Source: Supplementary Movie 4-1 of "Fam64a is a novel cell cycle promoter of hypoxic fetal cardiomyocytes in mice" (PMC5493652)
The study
The authors isolate heart muscle cells (cardiomyocytes) from fetal mouse ventricles, culture them under low or high oxygen, and study what controls their proliferation, including the protein Fam64a.

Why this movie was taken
To follow Fam64a over time in a single living cell. The cell is an embryonic day 15 fetal cardiomyocyte transduced with a baculovirus carrying wild-type Fam64a fused to GFP. This is one merged panel: phase contrast in grey, Fam64a-GFP in green. A companion file (4-2) shows the GFP channel alone. A white arrow in the first frame points to the green-labelled cell. The printed clock is hours:minutes and runs from -1:40 to 6:27 over 40 frames, so about 12.5 min per frame; zero is set to the first panel of the matching figure, so earlier times are negative. Scale bar 30 µm. The oxygen level for this recording is not clearly stated.

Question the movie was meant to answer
What happens to the Fam64a-GFP signal over time, where is it, and how does any change relate to what the cell itself is doing?

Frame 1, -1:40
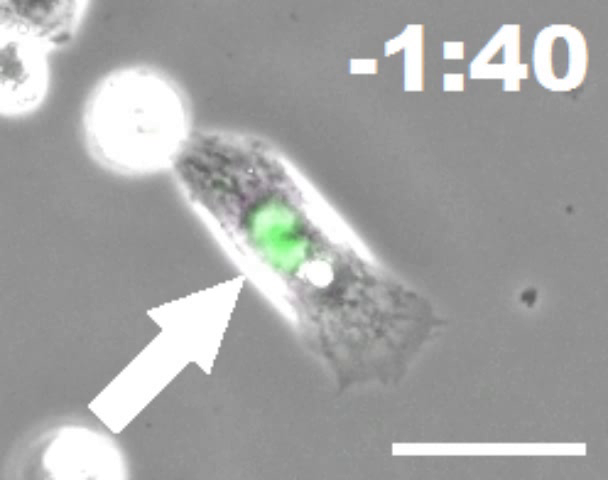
A fetal ventricular cardiomyocyte at embryonic day 15 can still divide, a capacity that mouse heart muscle largely loses soon after birth. To divide, it must replicate its DNA, condense its chromosomes, loosen its contractile apparatus and round up, then separate the chromosomes and cleave. Known from other work, Fam64a is a nuclear, cell-cycle-linked protein, abundant in proliferating cells and reported as a target of the APC/C, the ubiquitin ligase that marks mitotic proteins for destruction. The GFP fusion reports where Fam64a sits and how much remains. Because the baculovirus supplies the gene, its level need not follow the native promoter, so a rapid loss would point more towards protein turnover than transcription.

At this point the cardiomyocyte appears to be in interphase: it is elongated, about 50 µm long, and attached, with a thin, spiky spread margin at one end and granular cytoplasm, probably rich in mitochondria and myofibrils. Fam64a-GFP is concentrated in one compact oval of roughly 8 by 12 µm, matching a single intact nucleus, with little in the cytoplasm. Its unevenness may partly reflect nucleoli or the phase overlay. No condensed chromosomes or rounding are visible, and one frame cannot distinguish G1, S and G2.

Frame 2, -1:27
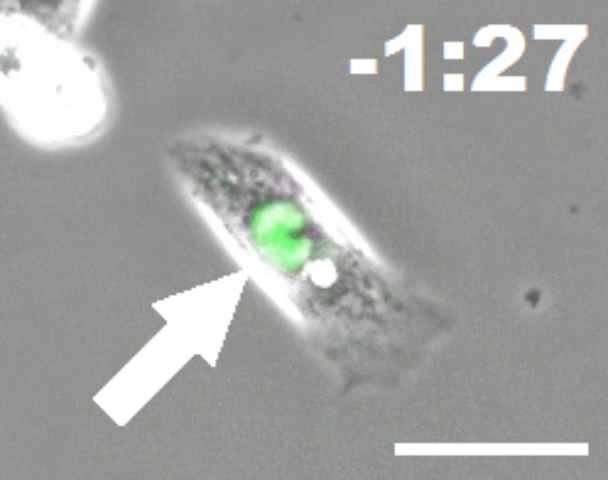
The cardiomyocyte is still in interphase, with an intact nucleus holding its Fam64a. Fam64a-GFP fills the same single compact oval at about the same strength, with no clear spread into the cytoplasm, so neither net loss of the protein nor nuclear envelope breakdown is evident over these 13 minutes. The notch on one side of the nuclear signal was already present. The GFP channel alone is dark there too, so the notch is probably a fold or indentation of the nucleus that holds no Fam64a, rather than granular cytoplasm lying over it or condensing chromosomes.

The cell keeps its elongated, attached shape, while its thin margin has changed outline: the fine spikes have given way to a smoother, flatter edge. This suggests ordinary actin-driven remodelling of its adhesions rather than mitotic retraction. The rounded neighbour that touched its opposite end is no longer there. It was probably only loosely attached and drifted off, possibly to join the cells nearby, and the cardiomyocyte held its position without it.

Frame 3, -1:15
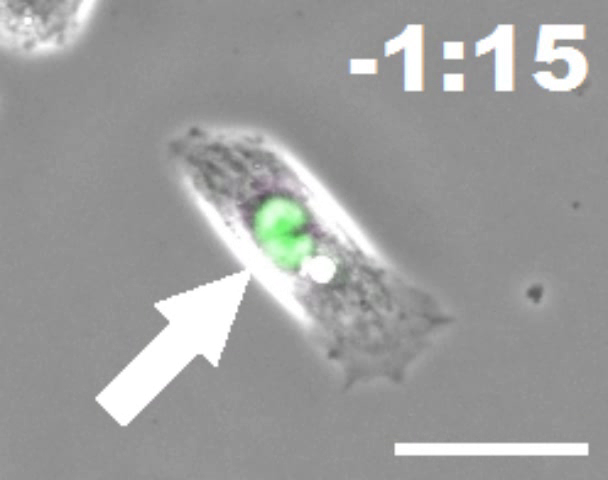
The cardiomyocyte remains in interphase and is keeping its Fam64a. Fam64a-GFP still fills one sharply bounded nucleus at much the same strength, so no large net loss has occurred over these 12 minutes, although the brightest part of the nucleus saturates the display and could hide a small change. The nuclear envelope is probably intact. The notch has held its place through a second interval, which favours a stable nuclear fold over chromosomes beginning to condense.

The cell is still elongated and firmly attached. Its spread margin has regained pointed tips, and small dark tips now show at the opposite end, so the smoother edge noted earlier was a brief fluctuation or a focus effect, not a lasting change. Lengthwise streaks in the cytoplasm at that end could be aligned myofibrils or rows of mitochondria, but phase contrast cannot tell which. The bright rounded cell nearby has also gone, leaving a flatter granular cell behind, which fits a loosely attached cell moving away.

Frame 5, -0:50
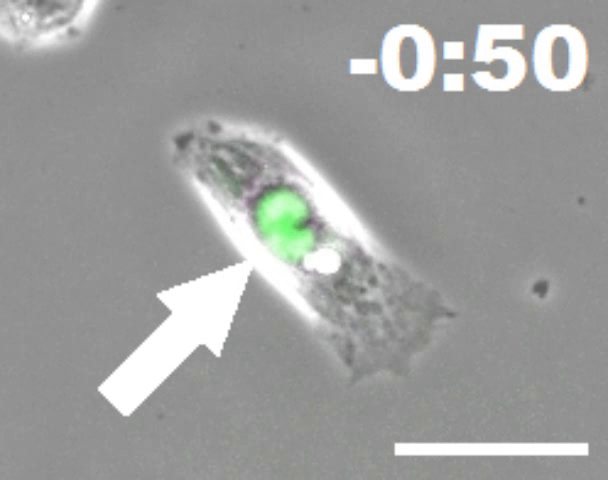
The cardiomyocyte is still in interphase, with Fam64a held in its nucleus and no visible step towards division. Over these 25 minutes, Fam64a-GFP stays at similar strength inside the same sharp oval, and the notch keeps its place, strengthening the case for a nuclear fold. The very faint signal over the streaky cytoplasm is not new: the GFP channel alone has shown it since the start, strongest at -1:27, rising and falling with the haze outside the cell. It is therefore more likely autofluorescence or background than Fam64a leaking out, since the nucleus has not dimmed or blurred.

The cell remains elongated and adherent. Its spread margin keeps its spikes, while the opposite end has tapered slightly and its tip has become denser, which probably reflects local adhesion and actin remodelling. A small rounded cell or cell fragment briefly touched that tip at about -1:02 and then left without visibly disturbing the cardiomyocyte. The phase-bright droplets beside the nucleus persist, and could be lipid or vacuoles.

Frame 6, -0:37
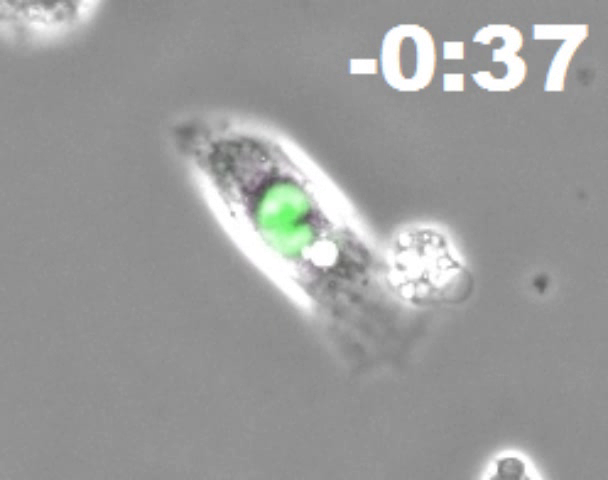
The cardiomyocyte is still in interphase and still retains its Fam64a, even as another cell touches its side. Fam64a-GFP remains at similar strength in one sharply bounded nucleus, with the notch in the same place, so neither net degradation nor nuclear envelope breakdown is apparent. The faint tint in the streaky cytoplasm has mostly faded without any matching change in the nucleus, which supports background or autofluorescence over leaking Fam64a.

A rounded cell packed with phase-bright vesicles, with a clear bleb on its far side and no visible Fam64a-GFP, has come to rest beside the spread end. It is probably a loosely attached and perhaps dying cell that drifted in, though phase contrast alone cannot establish that. The cardiomyocyte keeps its elongated outline and position. Its spikes and lengthwise streaks look softer, but the focus has shifted, so this is not good evidence that it is retracting its adhesions or dismantling myofibrils before mitosis.

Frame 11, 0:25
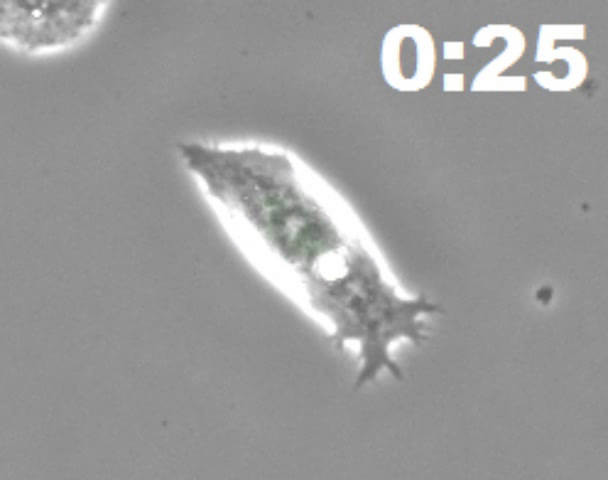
The cardiomyocyte has abruptly lost its compact nuclear pool of Fam64a while pulling in its spread end, so it is probably entering mitosis. Fam64a-GFP was still sharply bounded in the nucleus through 0:12, although its summed signal was then already about a quarter below that at -0:12, a hint of early decline that focus could also produce. Within the next 13 minutes it fell to a dim, patchy trace around the former nuclear position, with no clear oval or notch left and only about a tenth of the 0:12 signal in the GFP channel.

Nuclear envelope breakdown would release the protein and dilute it through the cell, while APC/C-driven destruction would remove it. Pure dilution should dim the signal without greatly lowering its sum, so some destruction is plausible, but the focus changed and very weak signal may be lost to the display, so one frame cannot settle it. Bleaching should not be this sudden.

At the same step, the broad thin margin withdrew into branched spikes, probably retraction fibres still holding the substrate, as expected in early mitotic rounding. The cell is still elongated, however, and no condensed chromosomes are clear. Contraction with injury and leakage of GFP remains possible. The vesicle-filled neighbour had left by -0:25, well before the loss, so its contact is an unlikely trigger.

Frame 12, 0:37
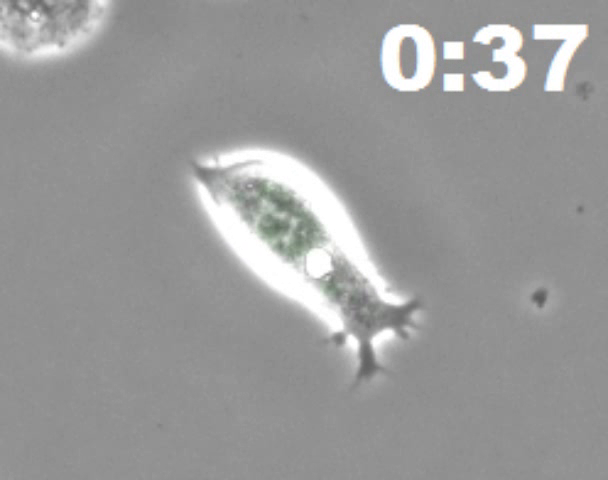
The cardiomyocyte is rounding up further, and its remaining Fam64a is now spread through the cell body, as expected if the nuclear envelope has broken down in early mitosis. Faint, mottled Fam64a-GFP occupies a much broader area than at 0:25, reaching around the bright droplet towards the branched end, and no nuclear boundary remains. The summed signal has recovered to about a third of its 0:12 value. New synthesis is unlikely to be that fast. More probably the thicker, better-focused cell brings more GFP above the display threshold, so the trace at 0:25 understated what was left.

Dispersal is now clear, but it probably does not explain everything, since about two thirds of the summed signal is still missing. Destruction of part of the Fam64a has probably begun in early mitosis, as the APC/C does to some other proteins before anaphase (PMC7271329), although lost faint signal makes the amount uncertain.

The body has shortened and bulged, its phase halo has thickened, and both ends have drawn in to narrow attachments, consistent with cortical contraction as adhesions are released. GFP retained inside a smooth-edged cell argues against membrane rupture. Condensed chromosomes still cannot be made out, so mitosis remains an inference.

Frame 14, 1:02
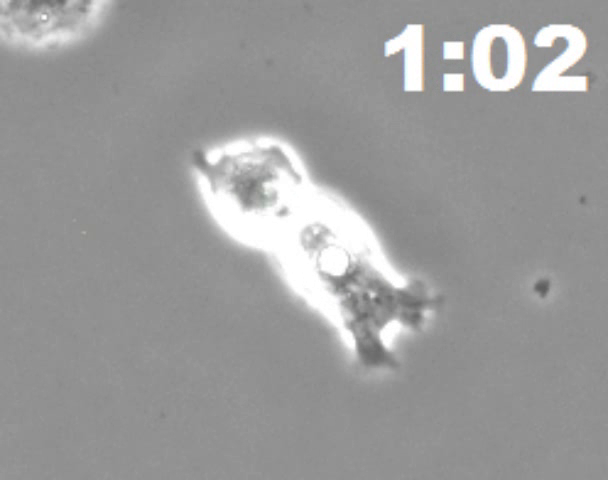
The cardiomyocyte has begun cytokinesis, and it had already lost most of its Fam64a before any furrow showed. At 0:50 it was still a single bulging body, yet its dispersed Fam64a-GFP had halved since 0:37, to about a fifth of its 0:12 value. Within the next 12 minutes a waist formed across its middle, as expected of a contractile actomyosin ring, leaving granular cytoplasm on either side, and the branched end widened into two broader lobes, suggesting it is starting to respread.

At 1:02 the GFP channel holds only about 4% of the 0:12 signal. What is left lies in small patches on both sides of the waist, roughly 10 µm apart, the clearer one in the half away from the branched end. They could mark Fam64a remaining near two separating chromosome sets, though this is a guess, since no chromosomes are visible.

A fall in signal that was already dispersed points to destruction rather than dilution. Its start in the undivided cell fits APC/C acting at or before anaphase onset. The phase images cannot date anaphase itself, and the waist is not yet a completed division.

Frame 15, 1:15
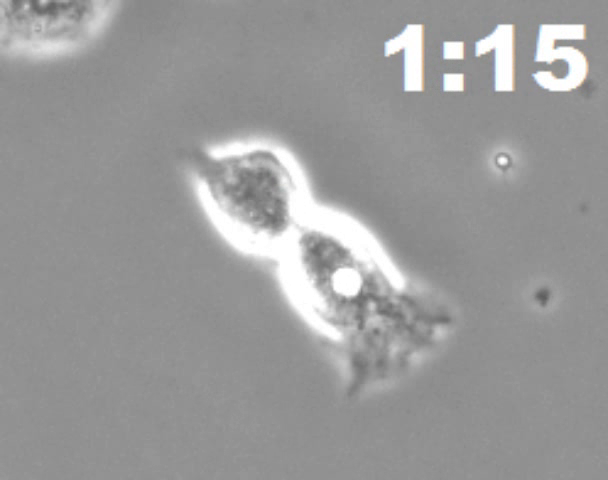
The cardiomyocyte is now well into cytokinesis, its furrow having closed from a broad waist to a narrow neck within about 12 minutes. Two separate granular bodies meet at a thin strand, probably the intercellular bridge left when an actomyosin ring constricts around the spindle midzone. This makes mitosis far more secure than the injury I considered at 0:25. Bridge cutting is not shown, and in other cardiomyocytes a furrow can regress to leave one binucleate cell.

The last patches of Fam64a-GFP have disappeared from both prospective daughters, in the GFP channel alone as well as in the merged view, so phase glare is not hiding them. This step clears only a small remnant, because most of the protein had gone before the furrow formed. The sequence is consistent with APC/C-driven destruction that starts earlier in mitosis and continues through mitotic exit, but it is not proof of it.

The daughter that inherited the bright droplet is respreading first: its two lobes have merged into a broad, thin margin, suggesting renewed actin protrusion and adhesion. Its sister remains compact, with a small attached tip.

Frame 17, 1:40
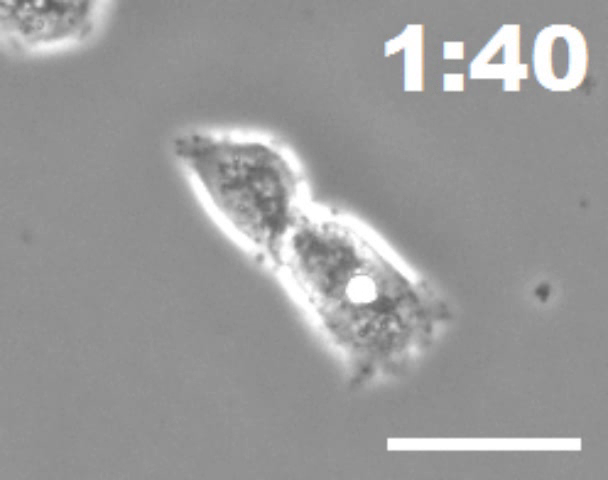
The two prospective daughters are leaving the rounded mitotic state and settling back onto the substrate, while Fam64a stays undetectable in both. Their phase halos have thinned steadily over these 25 minutes as the bodies flatten, which fits falling cortical tension and renewed adhesion at mitotic exit. The compact sister is now respreading too, tapering into a longer, granular attached tip. In the daughter with the bright droplet, granular cytoplasm, probably including mitochondria, has moved into the formerly thin margin without extending it much further.

The narrow neck has become a broader zone of contact, with a bright boundary still between the granular bodies. The daughters are probably pressing together as they flatten, although a hidden bridge or early furrow regression cannot be excluded.

No nuclear Fam64a-GFP has returned, even though the thinner cells are easier to see into. Continued degradation, as by APC/C in early G1 of other cells, could explain this, as could slow resynthesis. Re-formed nuclei cannot be clearly identified.

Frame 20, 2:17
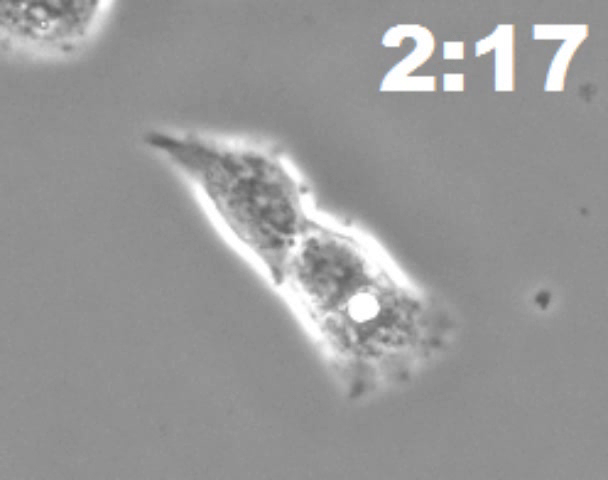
The two prospective daughters are continuing their post-mitotic re-attachment, and neither has rebuilt a detectable Fam64a pool about an hour after the signal vanished. Fam64a-GFP stays absent through small changes in focus, so a missed focal plane is an unlikely explanation. Sustained degradation, as by APC/C in the G1 of other cells, or low synthesis would both fit.

The sister without the droplet drives most of the change: its attached tip has grown into a slender process, reaching about 5 µm farther, mainly after 2:05. This probably reflects actin protrusion and new adhesion restoring an elongated form. The other daughter keeps its broad thin margin with little net advance.

A bright boundary persists between the granular bodies, and the waist remains indented, which makes early furrow regression less likely than I allowed at 1:40. It does not show that the bridge has been cut. The rounder granular region on the droplet daughter's side of the boundary could surround a re-forming nucleus, but no nuclear outline is clear.

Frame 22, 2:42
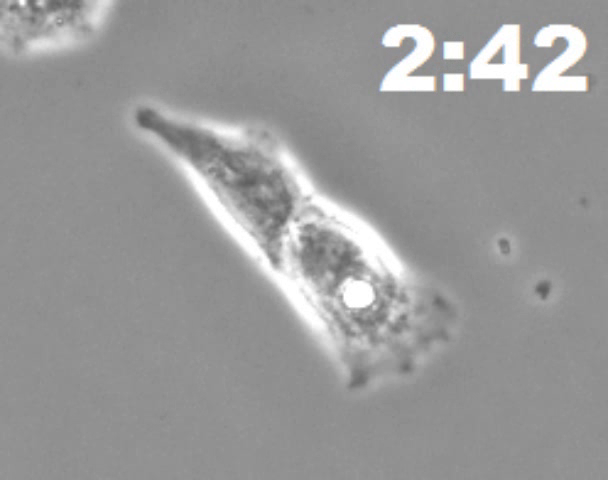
The two prospective daughters are still re-attaching and elongating after division, and neither has visibly rebuilt its Fam64a. Nearly 90 minutes after it became undetectable, Fam64a-GFP has not returned in either cell. This fits early G1, with continuing degradation or low synthesis, but phase contrast shows no clear nuclear outline to confirm the stage.

The sister without the droplet keeps lengthening. Its body has slimmed and its process has advanced a further 2 to 3 µm, ending in a denser, blunter tip, probably through actin protrusion and adhesion at the tip. The droplet daughter's broad margin makes no net advance. Dark spots persist along its edge and could be adhesion sites or small ruffles.

The waist is now shallower, so its indentation is weaker evidence against furrow regression than I suggested at 2:17. However, the boundary remains distinct across the contact and the granular contents stay apart, which favours two flattened cells pressed together. Final bridge cutting remains unproven.

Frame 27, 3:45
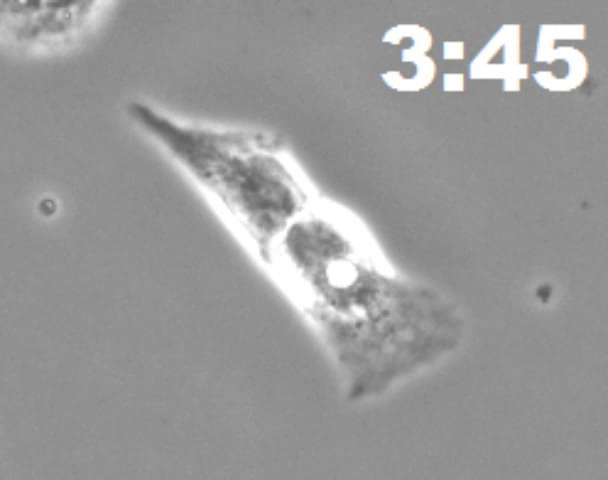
The two prospective daughters remain in a Fam64a-negative state while the droplet daughter polarises into a thick body and a flat outer sheet. Nearly two and a half hours after Fam64a-GFP became undetectable, neither cell shows a nuclear pool, which fits prolonged early G1 with continued degradation or low synthesis. Loss of vector expression cannot be excluded.

In the droplet daughter, granular cytoplasm spread into the thin margin by 3:07. By 3:32 the margin had become a broader, smoother sheet, and most of its dark edge spots had gone. Its outer edge advanced only slightly, while the droplet and thicker cytoplasm shifted a few micrometres towards the sister. Actin spreading and contractile pulling on the body could together produce this. The sister's process has sharpened at its tip but gained little length, so its fast elongation has slowed.

The bright boundary persists and the notch beside it is again distinct, further weakening early furrow regression. Compact rounded regions beside the boundary could be nuclei, but no envelope is resolved.

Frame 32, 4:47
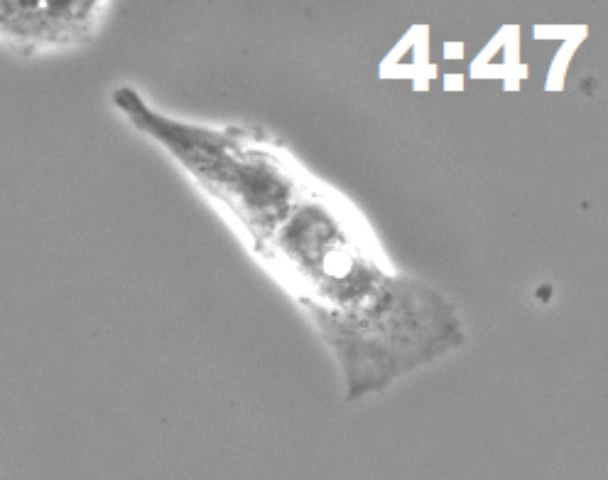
The two prospective daughters remain Fam64a-negative while they flatten more tightly against each other. About three and a half hours after Fam64a-GFP became undetectable, neither cell shows a nuclear pool. This still fits a G1-like state with continued degradation or low synthesis, though loss of vector expression is not excluded.

The notch between the cells filled in gradually and their shared flank was nearly smooth by 4:22 to 4:35. The boundary has thinned and dimmed, but persists. Falling cortical tension and growing cell–cell adhesion, probably through cadherins, could explain this. So the notch no longer argues against late furrow regression, as I suggested at 3:45; only the boundary does.

The sister's process has advanced another few micrometres, its tip switching between pointed and blunt as adhesions probably turn over. The droplet daughter's sheet has held its outer edge, while its droplet has shifted slightly towards the sister. A paler rounded area with darker spots beside the boundary could be its re-formed nucleus with nucleoli, but no envelope is resolved.

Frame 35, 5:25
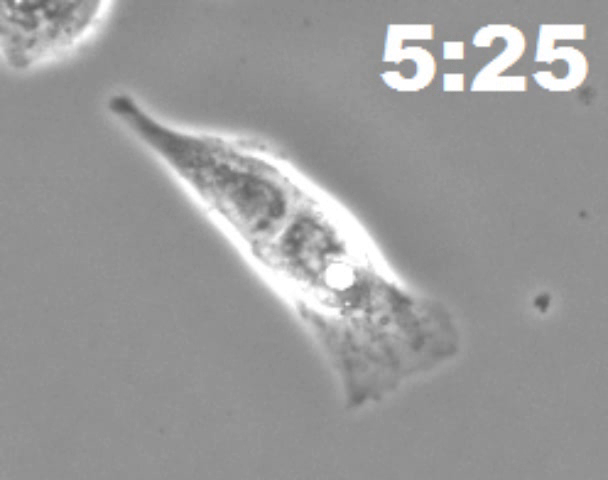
The two prospective daughters are still flattening as separate, Fam64a-negative cells. The bright boundary was crisp across the contact at 5:00 and 5:12 and remains visible now, though thinner. Its dimming at 4:47 therefore looks like a passing change in focus or cell shape, and late furrow regression is less likely than I suggested then. Whether the bridge has been cut is still unknown.

The droplet daughter's thick body is thinning into its sheet. Its halo has narrowed, and dark granules and streaks, possibly mitochondria and other organelles, now reach well into the sheet while its outer edge stays in place. Organelle transport after the actin sheet has anchored could explain this, although focus affects how clearly granules show. The sister's process keeps its length.

Four hours after Fam64a-GFP became undetectable, neither cell shows a nuclear pool, still fitting G1-like degradation or low synthesis. Rounded regions edged by dark granules flank the boundary and could be re-formed nuclei, but no envelope is clear.

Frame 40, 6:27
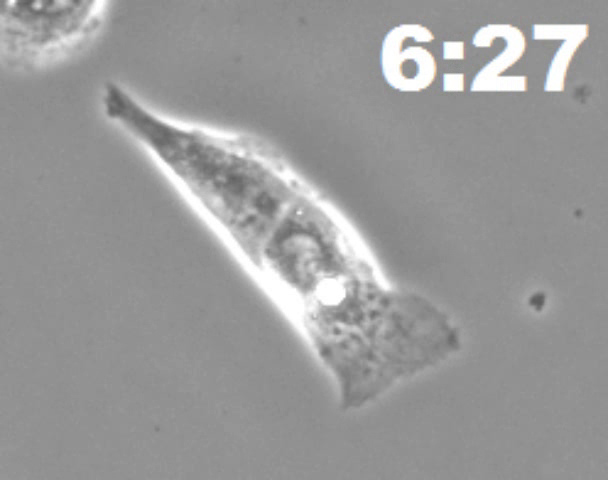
The two daughters end the recording as flattened, paired cells that still lack detectable Fam64a, about five hours after the signal vanished. In the droplet daughter, a pale rounded area rimmed by dark granules has become recognisable and persists as its shape and shading vary. It is probably the re-formed nucleus surrounded by organelles, which makes absence of Fam64a from an interphase nucleus more convincing than before. The sister's nucleus remains unclear. Sustained G1-like degradation, low synthesis or lost vector expression all remain possible.

The boundary now crosses the contact as a thin, continuous line, favouring two separate cells over a regressed furrow, though bridge cutting is still not shown. Discrete granules have gathered at the base of the droplet daughter's sheet while its edge holds, and the droplet has drifted slightly back towards the sheet, consistent with organelles redistributing as the body flattens.

Overall, nuclear Fam64a dispersed around mitotic entry, fell to about a fifth while the cell was still undivided, and lost its last trace during cytokinesis, a sequence that fits APC/C-driven turnover without proving it.

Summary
A cell cycle drives this system: a fetal cardiomyocyte loosens its adhesions, divides, then re-attaches as two daughters, and Fam64a changes in step. From -1:40 to 0:12 the interphase cell stayed elongated and held a sharply bounded nuclear pool of Fam64a-GFP, perhaps dimming slightly from 0:00. Between 0:12 and 0:25 this pool dispersed as the spread end retracted, and by 0:37 a faint signal filled the bulging cell body, probably because the nuclear envelope had broken down. By 0:50, with the cell still undivided, the summed signal had fallen to about a fifth of its 0:12 value. By 1:02 a waist had formed, as expected of an actomyosin ring, and only about 4% remained, in small patches on both sides of it. By 1:15 a narrow neck joined two bodies and no signal was detectable. The APC/C targets Fam64a for destruction in each cell cycle (PMC9118685), which is a likely explanation here. From 1:40 to 6:27 the daughters flattened, one lengthening a process and the other spreading a sheet, with a boundary between them. Neither visibly regained Fam64a.

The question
The movie answers the descriptive question clearly for one cell. Fam64a-GFP was nuclear through interphase (-1:40 to 0:12), dispersed and mostly disappeared while the cell contracted (0:25 to 0:50), left a trace as the furrow appeared (1:02), and was undetectable from 1:15 to 6:27. Most of the loss therefore precedes visible cytokinesis. A fibroblast filmed in the same study is a useful contrast: after dispersal it kept over four fifths of its summed signal, stayed bright as it cleaved, and still showed Fam64a in its two daughters 22 minutes later. Dilution alone is thus a weak explanation for the cardiomyocyte's loss, and the authors' legend likewise puts the loss before anaphase in cardiomyocytes and at the completion of mitosis in fibroblasts. The contrast is not absolute: a second cardiomyocyte kept much of its dispersed signal until it split in two. The mechanism is answered only partly, because no APC/C inhibition or mutant is shown, focus and cell thickness changed, the interphase nucleus saturates the display, and very weak signal may be cut off. Chromosomes were never resolved, so the exact mitotic phase of each step, including anaphase, is inferred. Final bridge cutting is not shown.

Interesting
1. The cell never fully rounded, and its daughters kept its long axis and contrasting ends, with the sheet re-forming where the original margin lay. Persistent adhesions may store cell shape through mitosis, as retraction fibres do in other cells (PMC7614879). The shape is clear, the cause a guess. Imaging paxillin and actin, or cutting the retraction fibres by laser, would test it.

2. Fam64a stayed undetectable for about five hours although a vector supplies the gene. Sustained G1 degradation is plausible (moderate confidence), but low synthesis or vector loss is possible. Co-expressing a stable fluorescent protein from the same vector with a FUCCI cell-cycle reporter, then inhibiting the proteasome or depleting Cdh1, would separate these.

3. The daughters respread differently: the one with the droplet widened its margin by 1:15, while its sister extended its process mainly after 2:05. This may reflect unequal inheritance of adhesions, or of organelles such as the droplet. The asymmetry is clear in this single division. Many divisions with adhesion and lipid markers would show whether it is systematic.

